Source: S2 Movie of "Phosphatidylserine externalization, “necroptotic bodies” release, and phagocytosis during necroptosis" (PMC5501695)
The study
The authors compare two regulated forms of cell death, apoptosis and necroptosis, in cultured cells, asking about phosphatidylserine on the cell surface and the state of the plasma membrane.

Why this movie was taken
It is one of a set of live recordings of U937 cells (human myelomonocytic line) under different treatments. Here the cells received TNFα plus a SMAC mimetic (TS), without the caspase inhibitor zVAD; the authors use this as their apoptosis stimulus, for comparison with untreated and necroptosis-stimulated cells. Annexin V-FITC (green) binds phosphatidylserine, normally on the inner leaflet of the plasma membrane; it can also reach it inside a cell whose membrane is open. Propidium iodide (PI, presumably the red signal) does not cross an intact membrane and fluoresces on binding DNA or RNA. The grey cell outlines appear to be transmitted light. Single field, EVOS FL Auto fluorescence microscope, pictures every 15 min according to the caption. No clock or scale bar is visible in the two frames seen; total duration and the start time relative to treatment are not stated.

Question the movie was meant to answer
Do individual cells become labelled by annexin V, by PI, or by both, and when does each label appear in a given cell?

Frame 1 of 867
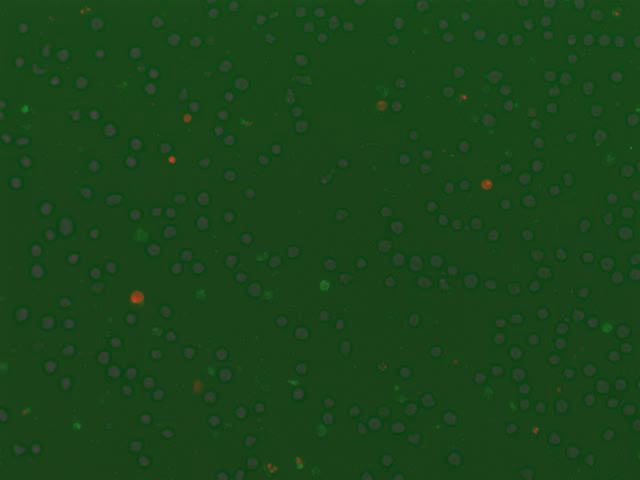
These U937 cells are suspension-growing myelomonocytic cells, and most still keep phosphatidylserine (PS) on the inner leaflet and their plasma membrane sealed: the great majority are round, separate and free of both annexin V and PI. In healthy cells, ATP-driven flippases maintain that lipid asymmetry.

From other work, TNFα engages TNFR1, while the SMAC mimetic removes cIAP1/2, freeing RIPK1 to assemble with FADD and caspase-8. Without zVAD, caspase-8 can activate executioner caspases and restrain RIPK3-driven necroptosis. Caspases then inactivate flippases and activate the scramblase Xkr8, exposing PS while the membrane is still intact. With no phagocytes to clear them, such cells usually leak later (secondary necrosis). The expected order is therefore annexin V first and PI later, and the movie tests this cell by cell.

A minority is already dead or damaged. A few whole cells carry strong PI, so their membranes are open, and small PI-positive bodies are probably shrunken cells or fragments. Scattered annexin V-positive patches, many faint and irregular, could be PS-exposing cells or debris. Since the start relative to treatment is unknown, these may be ordinary culture death or early responders, and one frame cannot show which label came first. The diffuse background could hide weak annexin V binding.

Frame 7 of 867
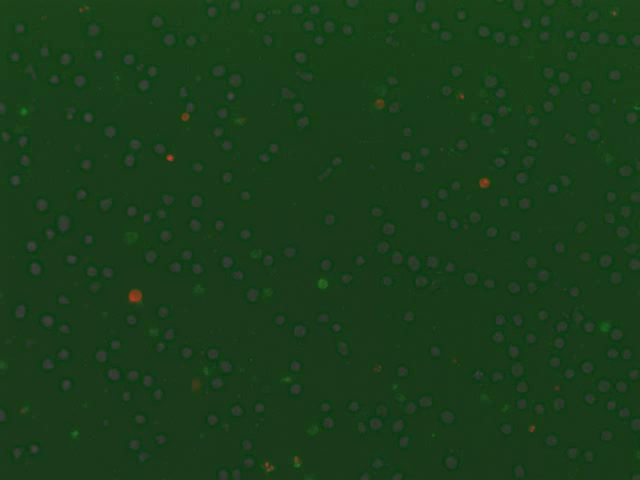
The population has not visibly entered a wave of death: the same few cells and fragments carry PI, no further whole cell has clearly gained either label, and most remain round and unlabelled. That would fit a lag while RIPK1, FADD and caspase-8 assemble and activate executioner caspases, but this stage is invisible here. One early exception is an unlabelled cell at the edge of the right-hand group: round at the start, it now has a knobbly outline, perhaps the first blebbing. Each picture is held for about five movie frames, so at 15 min per picture one frame is worth about 3 min, the movie spans about 43 h, and well under an hour has passed.

One round annexin V-positive cell near the middle of the field stays without evident PI, as expected if PS is exposed on a still-sealed membrane, though its PS exposure began before the movie. The largest PI-positive cells show no obvious annexin V, perhaps because strong PI masks it in the overlay. The diffuse annexin-channel background has dropped, probably not a cellular change, and still reveals no obvious annexin V rims on the unlabelled cells.

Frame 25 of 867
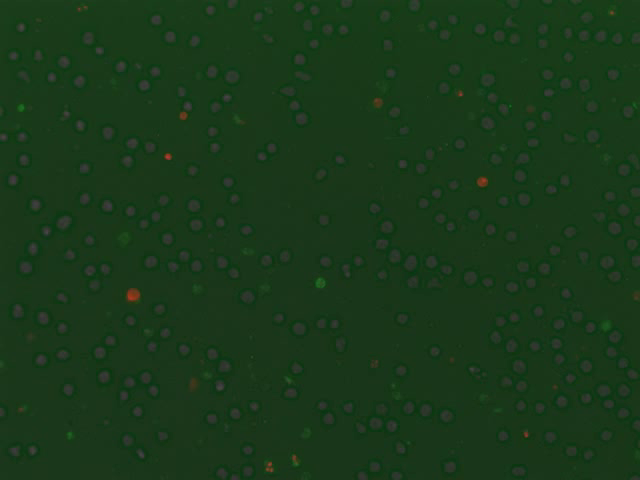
Most U937 cells still keep PS inside and PI out, so the population remains in the lag before widespread death; they shift position but gain no clear label. The round annexin V-positive cell near the middle still excludes PI, so its membrane probably remains sealed, which makes it the best candidate so far for prolonged PS exposure before leakage. The largest PI-positive cells persist without an obvious change, as expected of corpses with no phagocytes to remove them.

Execution is visible in shape in at least one cell: the knobbly cell at the edge of the right-hand group comes apart in place into a small cluster of bodies, within about an hour, without gaining PI or clear annexin V. In other apoptotic cells, caspase-cleaved ROCK1 drives actomyosin contraction and blebbing, which would produce this; the cause is not reported here. Another cell right of the middle looks lobed and may only be overlapping a neighbour. Weak annexin V binding could be lost in the background. A faint PI-positive object now at the right edge may simply have drifted in.

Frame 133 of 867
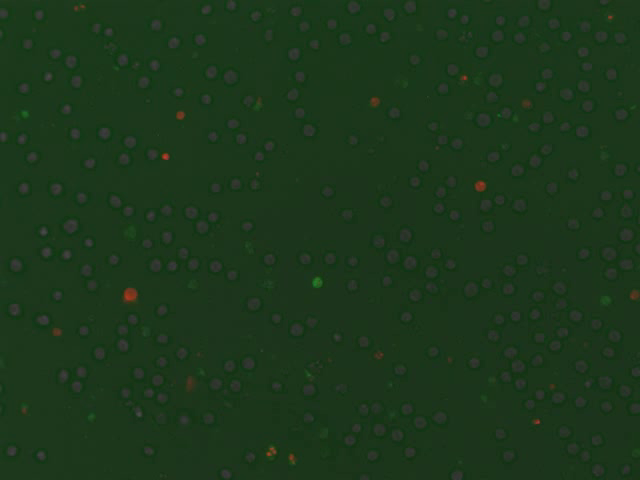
Most U937 cells still keep PS inside and PI out, so the population remains in the lag before widespread death. A few cells may now be starting to break up: loose, granular clusters with little or faint annexin V lie among intact cells near the upper edge and below the middle of the field. They could be apoptotic bodies made by caspase-driven blebbing, but drifting debris is an alternative. The broken cell at the edge of the right-hand group persists as a cluster of bodies for several hours, so its fragmentation was lasting; by the end a single round cell lies there, and the bodies have either scattered or been covered by a neighbour that moved in.

The round annexin V-positive cell near the middle still excludes PI throughout, while its annexin V signal nearly doubles from its starting level, probably as more PS reaches the surface. That strengthens the case that PS exposure and membrane opening can be separated by a long delay.

A faint PI-positive body to the left of the large PI-positive cell brightens gradually as it drifts. More PI could be reaching its nucleic acid, but settling into focus is at least as likely, since two other faint PI-positive bodies on the right also sharpen. None shows a clear switch from unlabelled to PI-positive.

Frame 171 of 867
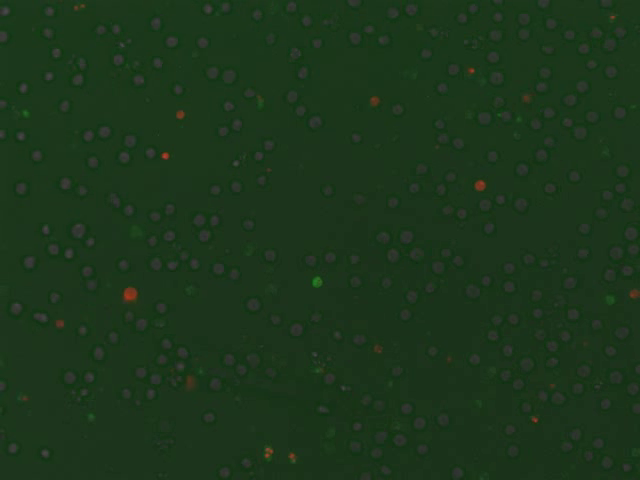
The first wave of apoptotic execution is probably under way in scattered single cells, while most of the population still keeps PS inside and PI out. In a trio of round cells in the lower left, the lowest breaks into a loose cluster of small bodies between two closely spaced frames while its two neighbours stay intact. Similar clusters now appear among round cells beside the blurred PI-positive object and left of the upper centre. Because one arises where a whole cell stood, drifting debris is a less likely explanation than before. Caspase-driven actomyosin contraction and blebbing would fit, and the unsynchronised timing probably reflects cell-to-cell differences in caspase-8 activation.

These clusters show no clear PI, so the bodies may still be sealed, although too little nucleic acid could look the same. Annexin V is faint or absent on them; weak binding could be lost in the background, so PS timing stays unresolved. The round annexin V-positive cell near the middle still excludes PI.

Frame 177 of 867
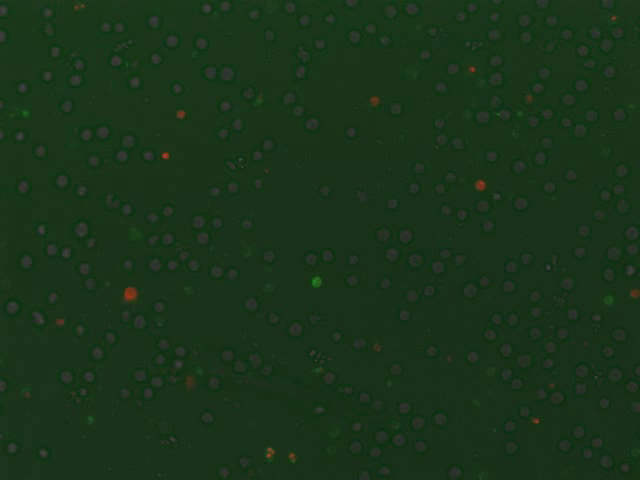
Apoptotic execution continues in scattered single cells, while most of the population still keeps PS inside and PI out. A round cell just below and to the right of the large PI-positive cell, right of the middle, shrinks within one picture to a small, refractile body with little beside it. Rapid water loss and condensation at the start of breakup would fit, since the body lies where the cell stood. In the left part of the field, an elongated cell becomes notched and nearly divided into lobes; blebbing would fit, but so would two touching cells separating.

The older clusters persist rather than dissolving. The one below the middle loosens into more distinct bodies, as expected if apoptotic bodies part once actomyosin contraction has broken up the cell and no phagocyte removes them.

None of these bodies gains clear PI or annexin V. Shape change therefore precedes detectable labelling here, but weak PS exposure could be hidden by the background. The annexin V-positive cell near the middle still excludes PI, and the PI-positive corpses are unchanged.

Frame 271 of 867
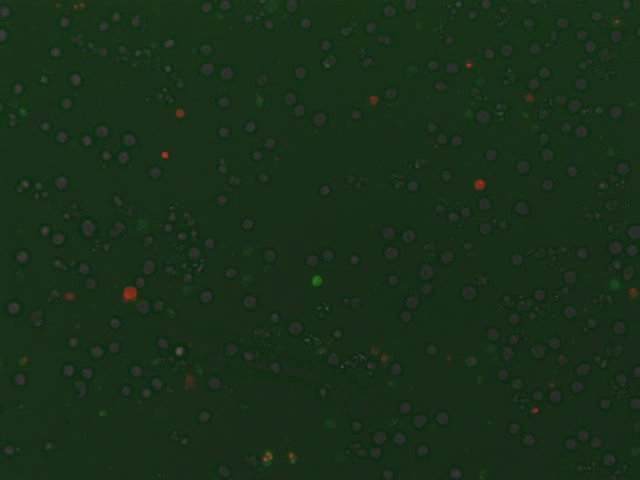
Apoptotic execution has spread from scattered cells to much of the population: clusters of small bodies now replace many round U937 cells, especially above and to the right of the largest PI-positive corpse, below the middle and in the right-hand group. In the first area, clusters appear one after another beside intact cells, so the cells probably cross the caspase threshold independently. Each fragments quickly, then its bodies persist and spread. The notched cell on the left becomes an irregular, multilobed mass, favouring blebbing over two cells separating. One cell in the lower left turns compact and refractile, probably through water loss and condensation.

The new fragments show neither clear PI nor clear annexin V. Their membranes may still be sealed, but weak labelling of small bodies could be missed. One whole cell behaves differently: a round, unfragmented cell to the lower right of the middle gains a faint annexin V rim while excluding PI, which fits PS exposure on a sealed membrane without breakup. A faint PI-positive spot below the middle may have drifted in. The long-followed annexin V-positive cell near the middle still excludes PI, so widespread breakup has come without a matching wave of PI entry.

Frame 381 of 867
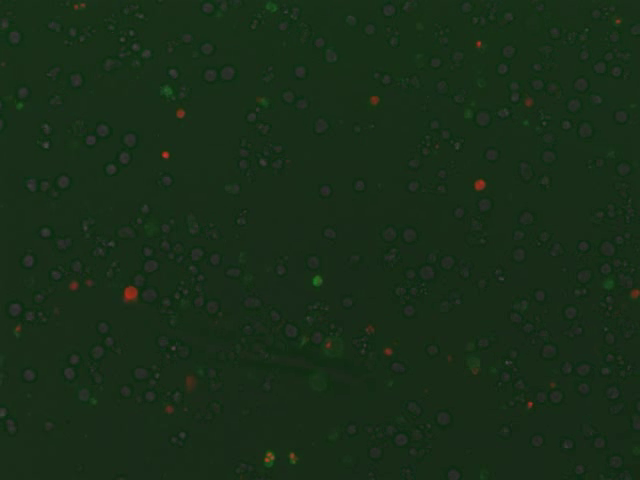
Execution keeps spreading through the U937 population, and the two labels now part clearly in time in one whole cell. The round cell to the lower right of the middle keeps its faint annexin V rim, without PI, for about five hours in all; then, between neighbouring pictures, it loses its round outline and gains a distinct PI spot, after which its annexin V strengthens. PS was exposed first, the membrane then opened abruptly, and annexin V probably gained access to inner-leaflet PS as well.

PS also becomes detectable on a fragment cluster in the upper left, which gains annexin V and keeps it without evident PI. Detectable annexin V follows fragmentation there, though earlier weak binding could have been missed. The compact, refractile cell in the lower left soon gives way to small bodies, supporting condensation followed by breakup. Several round cells left of the upper centre are also replaced by fragments.

Below the middle, two large, pale, rounded bodies with diffuse annexin V emerge from a blur. One already has PI when it becomes recognisable, so its order is unknown; the other has none yet. They may be swollen, dying cells that float or settle into focus. The long-followed annexin V-positive cell still excludes PI, and most fragments remain unlabelled.

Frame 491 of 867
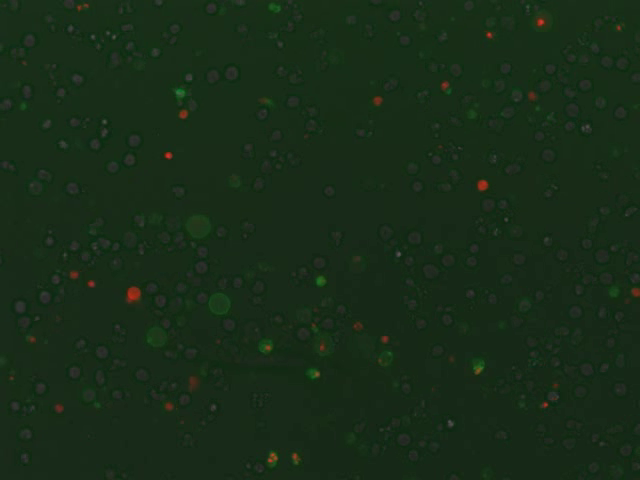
Some dying U937 cells now pass from PS exposure through leakage to collapse. Below the middle, a pale, swollen annexin V-positive disc with no PI develops a central PI spot about two hours after it became visible, then shrinks in less than an hour into a compact, brighter body with the PI spot at its edge. A second disc, left of it, follows the same course. Both are sharply outlined before they shrink, so collapse of a leaky cell explains this better than settling into focus. The confined PI suggests condensed nuclear material, and the bright annexin V suggests folded membrane with its inner leaflet now reachable.

Near the largest PI-positive corpse, three large annexin V-positive discs appear, still without clear PI. The upper one forms in place: a knobbly clump of fragments rounds up and swells to about twice the width of an intact cell as annexin V spreads over it. A fragmented cell can therefore re-round and balloon, probably by taking up water. The lower-left disc sharpens out of a blur, so it may have settled there.

The cell to the lower right that leaked earlier grows brighter in both labels. The long-followed annexin V-positive cell and the labelled upper-left cluster show no distinct PI, and many cells and fragments remain unlabelled.

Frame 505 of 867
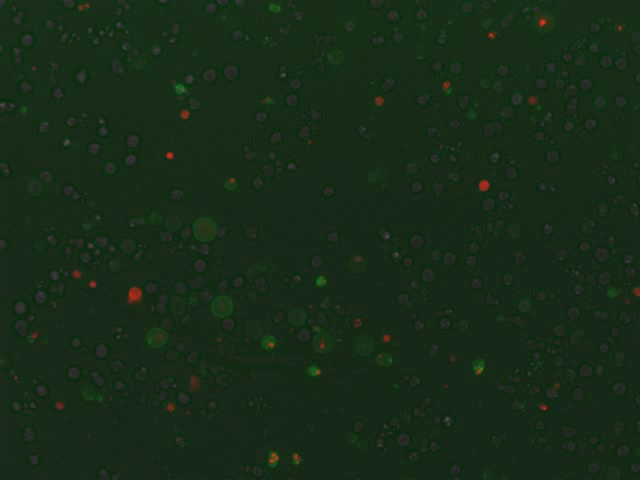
Some annexin V-positive U937 cells are losing their membrane barrier, in the order expected for secondary necrosis. All three large discs near the largest PI-positive corpse gain weak central PI: it is clearest in the upper and lower-left ones and only a trace in the third, which has the sharpest annexin V rim. In a smaller annexin V-positive cell left of the upper centre, a faint PI hint grows into a distinct spot as its annexin V also brightens. PS probably became accessible first, then PI seeped in and bound residual nuclear material.

The faint signal becomes visible in all three discs at nearly the same time, so it may have been present slightly earlier and only now be resolvable. Settling into focus remains an alternative for the smaller cell. Further pale annexin V-positive discs emerge below the middle and near the upper edge, so more cells may be reaching this stage.

The long-followed annexin V-positive cell near the middle has at most a trace of PI and the labelled upper-left cluster has none that is distinct, showing that the delay varies between cells. Most others remain unlabelled.

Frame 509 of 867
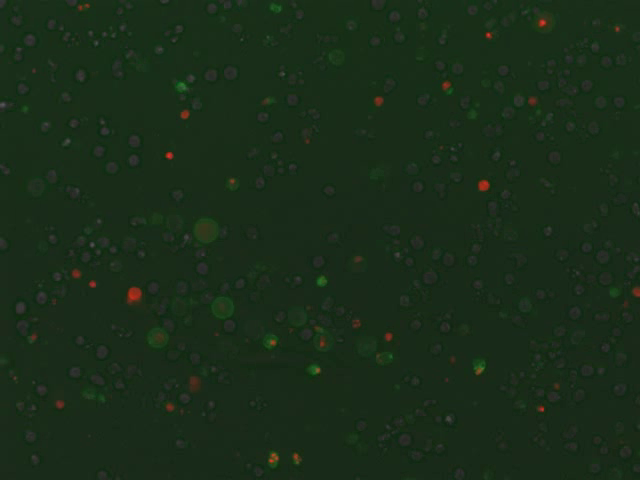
Membrane leakage advances slightly over this short interval. Central PI strengthens in all three large discs near the largest PI-positive corpse, most in the upper one and least in the one with the sharper annexin V rim, so PI is still accumulating inside cells that keep a smooth, rounded outline. Small or slow leaks, rather than a large tear, would fit.

The double-positive cells below the middle keep PI in compact spots within or beside annexin V-positive bodies. This suggests that residual nuclear material stays confined after the membrane opens, rather than dispersing at once. Two paler annexin V-positive discs below the middle still show no clear PI, so neighbouring cells remain at different stages.

The long-followed annexin V-positive cell near the middle still lacks a distinct PI spot, and most other cells and fragments remain unlabelled. Membrane opening is therefore not synchronised across the population.

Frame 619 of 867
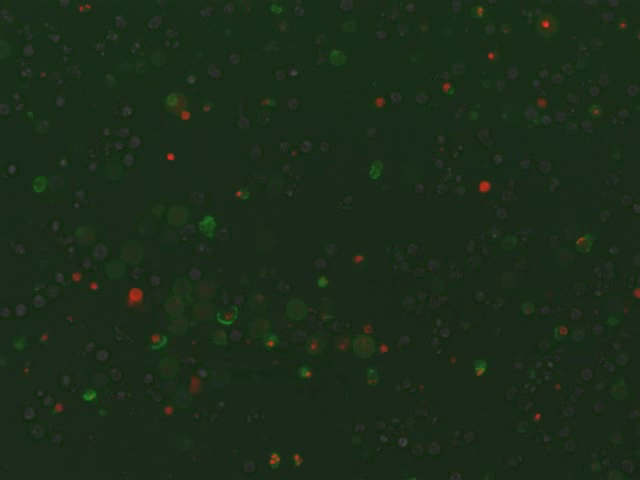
Secondary necrosis ends in an abrupt step in these large cells: swollen, leaky cells collapse. The three large discs near the largest PI-positive corpse go one after another, each between neighbouring pictures about 15 min apart. The upper one crumples first into a strongly annexin V-positive remnant, the sharp-rimmed one becomes a crescent around a PI spot about two hours later, and the lower-left one follows only at the end of the interval.

PI strengthens in all three before collapse, so the order is annexin V, then PI, then structural failure. Probably water influx stretched the membrane until it tore and folded, concentrating annexin V. Their nuclear contents then differ: in the upper cell PI had spread through most of the body and vanishes at collapse, as expected if dispersed nucleic acid escapes through a large tear, whereas the two crescents keep a compact PI spot, probably chromatin that stayed condensed.

More pale annexin V-positive discs emerge around this corpse, some with faint PI, and further double-positive cells appear on the right. The long-followed annexin V-positive cell has gained a weak, patchy PI tint but no distinct spot, so its leak, if real, is slow.

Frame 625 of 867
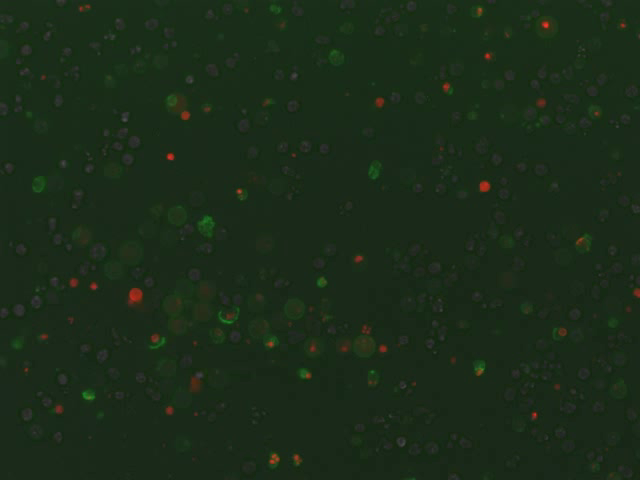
The swollen, leaky U937 cells mostly hold their state over this short interval: none of the large annexin V-positive discs around the largest PI-positive corpse collapses. The crumpled remnant and both crescents keep their form, so collapse is brief compared with the life of the remains. The crescents still lie against PI spots, which suggests that torn, folded membrane stays attached to condensed nuclear material.

A small annexin V-positive cell between the two crescents and the double-positive cells may have a slightly clearer rim and PI spot, but better focus would look the same, so it is not a firm new PI entry. Below the middle, one PI-positive body stays divided into several small spots, as it has been since the start. It is probably a nucleus already broken up by chromatin condensation and caspase-activated nuclease, and it shows how stable such a corpse is without phagocytes.

The long-followed annexin V-positive cell keeps its weak PI tint without a distinct spot, and many cells and fragments remain unlabelled.

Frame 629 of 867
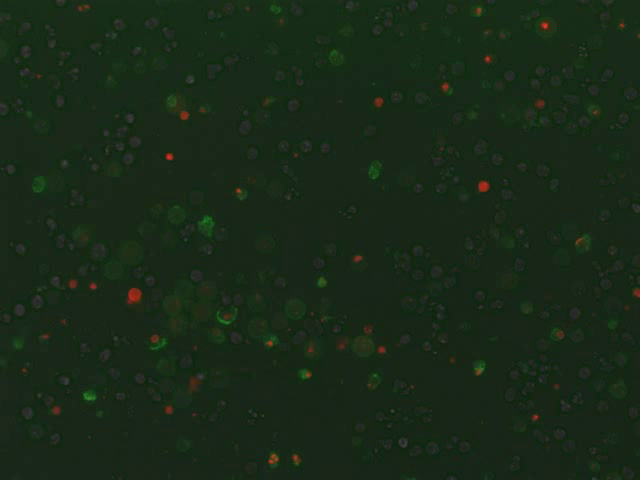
The dying U937 population holds its state over this short interval: no unlabelled cell clearly gains annexin V or PI, and none of the large, leaky discs around the largest PI-positive corpse collapses. The crumpled remnant and both crescents persist, with PI still beside the folded membrane, so torn membrane and residual nuclear material probably remain attached.

The only possible progress is in an unlabelled cell or fragment cluster just below and left of the middle. Its larger body becomes less distinct and several small bodies lie apart, which would fit apoptotic bodies separating, although reorientation could look similar. They show no clear label, so sealed membranes or too little bound dye are both possible.

The whole picture dims slightly in every channel, so the weaker PI spot in the small annexin V-positive cell near the crescents is not evidence of lost nucleic acid. The PI-positive body below the middle still consists of several spots, only less sharply separated. The long-followed annexin V-positive cell still lacks a distinct PI spot.

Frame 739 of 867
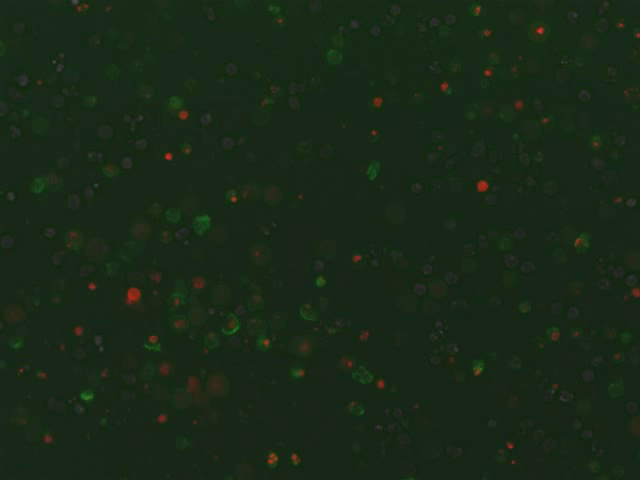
Secondary necrosis is spreading, and PI now also enters cells with no detectable annexin V. Above and left of the sharp crescent, a pale, unlabelled round cell stands unchanged for hours, looks slightly larger and fainter, and then becomes compact and brightly PI-positive between neighbouring pictures, with no annexin V before or after. Near the blurred PI-positive corpse, a second unlabelled body gains PI gradually and condenses. These may be cells opening without much PS within reach of the dye, or late PS exposure missed because the annexin V signal of a long-labelled cell is also fading.

Elsewhere annexin V-positive discs collapse. Two below the middle fail soon after one another: the one nearer the PI-positive bodies crumples abruptly and loses its diffuse PI, fitting nucleic acid escape through a large tear, and the other shrinks and folds over a longer time into a crescent. In the cluster beside the largest PI-positive corpse, another gives way to a ragged remnant. Probably water influx stretches membranes that ATP-starved cells can no longer repair.

PI builds gradually in several pale discs, including one of a pair below this cluster, in keeping with slow leakage. Fewer unlabelled cells remain distinct. The long-followed annexin V-positive cell keeps only a weak PI tint, so PS exposure does not commit every cell to prompt leakage.

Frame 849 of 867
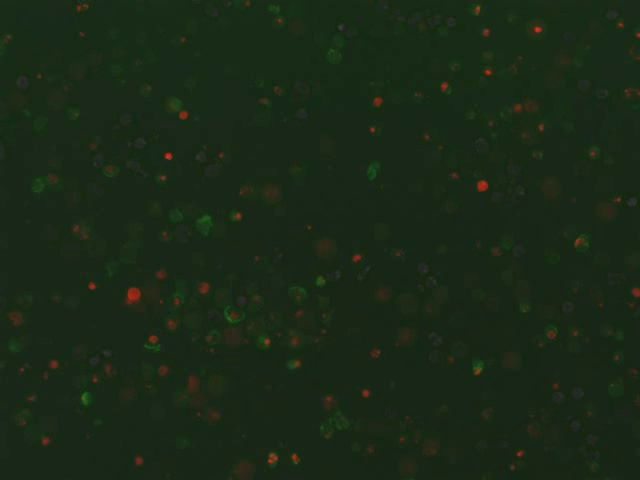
Secondary necrosis is reaching more of the U937 population: PI now fills several pale, swollen cells, including one at the middle, others to its lower right and more on the right side. The one at the middle fills gradually over hours. Their PI is faint and spread across the body, as expected if chromatin decondenses or RNA binds dye after slow leakage, though defocus could also blur it. Annexin V on them is barely above background, unlike the strong rims of the earlier discs, so the annexin-first order is not shown for these late cells; fading of the annexin V signal could hide it. Far fewer unlabelled cells remain distinct.

Leaky cells then diverge. Below the middle, one large PI-positive disc contracts into a compact body with a PI spot and visible annexin V, while another, up and left of it, shrinks more slowly to faint fragments. In the pair below the cluster, one disc gradually loses PI yet keeps its outline, so nucleic acid may be escaping or being degraded, unless its nucleus left focus. The older crescents persist.

The long-followed annexin V-positive cell keeps a weak PI tint that is hardly growing, so its leak, if real, remains slow.

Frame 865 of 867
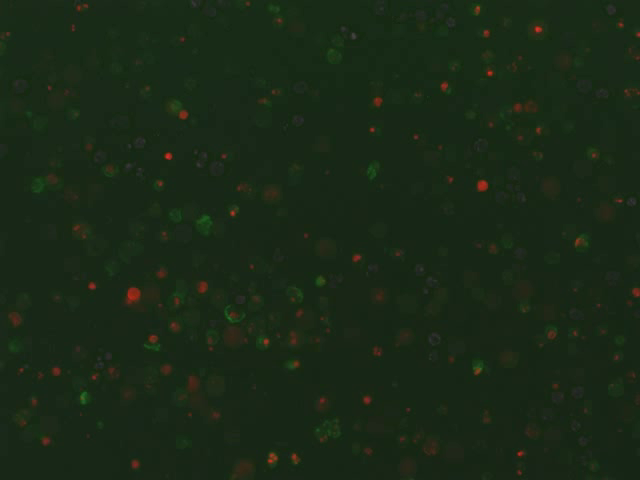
The U937 population is ending as a slowly changing mixture of leaky corpses, with no new wave of PS exposure or PI entry over this short interval. The swollen disc at the middle loses much of its faint PI but keeps a pale outline, so nucleic acid may be escaping or being degraded, although a focus shift could also dim it. Below and to the right of the long-followed annexin V-positive cell, another leaky cell's diffuse PI becomes a more distinct central spot, perhaps as residual chromatin compacts or simply comes into focus. Below that cell, one PI-positive body stays divided into several small spots, as it has been since the start, as expected of an apoptotically fragmented nucleus.

The long-followed annexin V-positive cell keeps only its faint PI tint, and some cells remain unlabelled. In the early and middle parts of the movie, annexin V preceded PI wherever the order could be followed, with delays that varied widely, and fragmentation sometimes preceded both. Later, some cells took up PI without detectable annexin V. Many labelled bodies drifted or settled into view, so their order remains unknown.

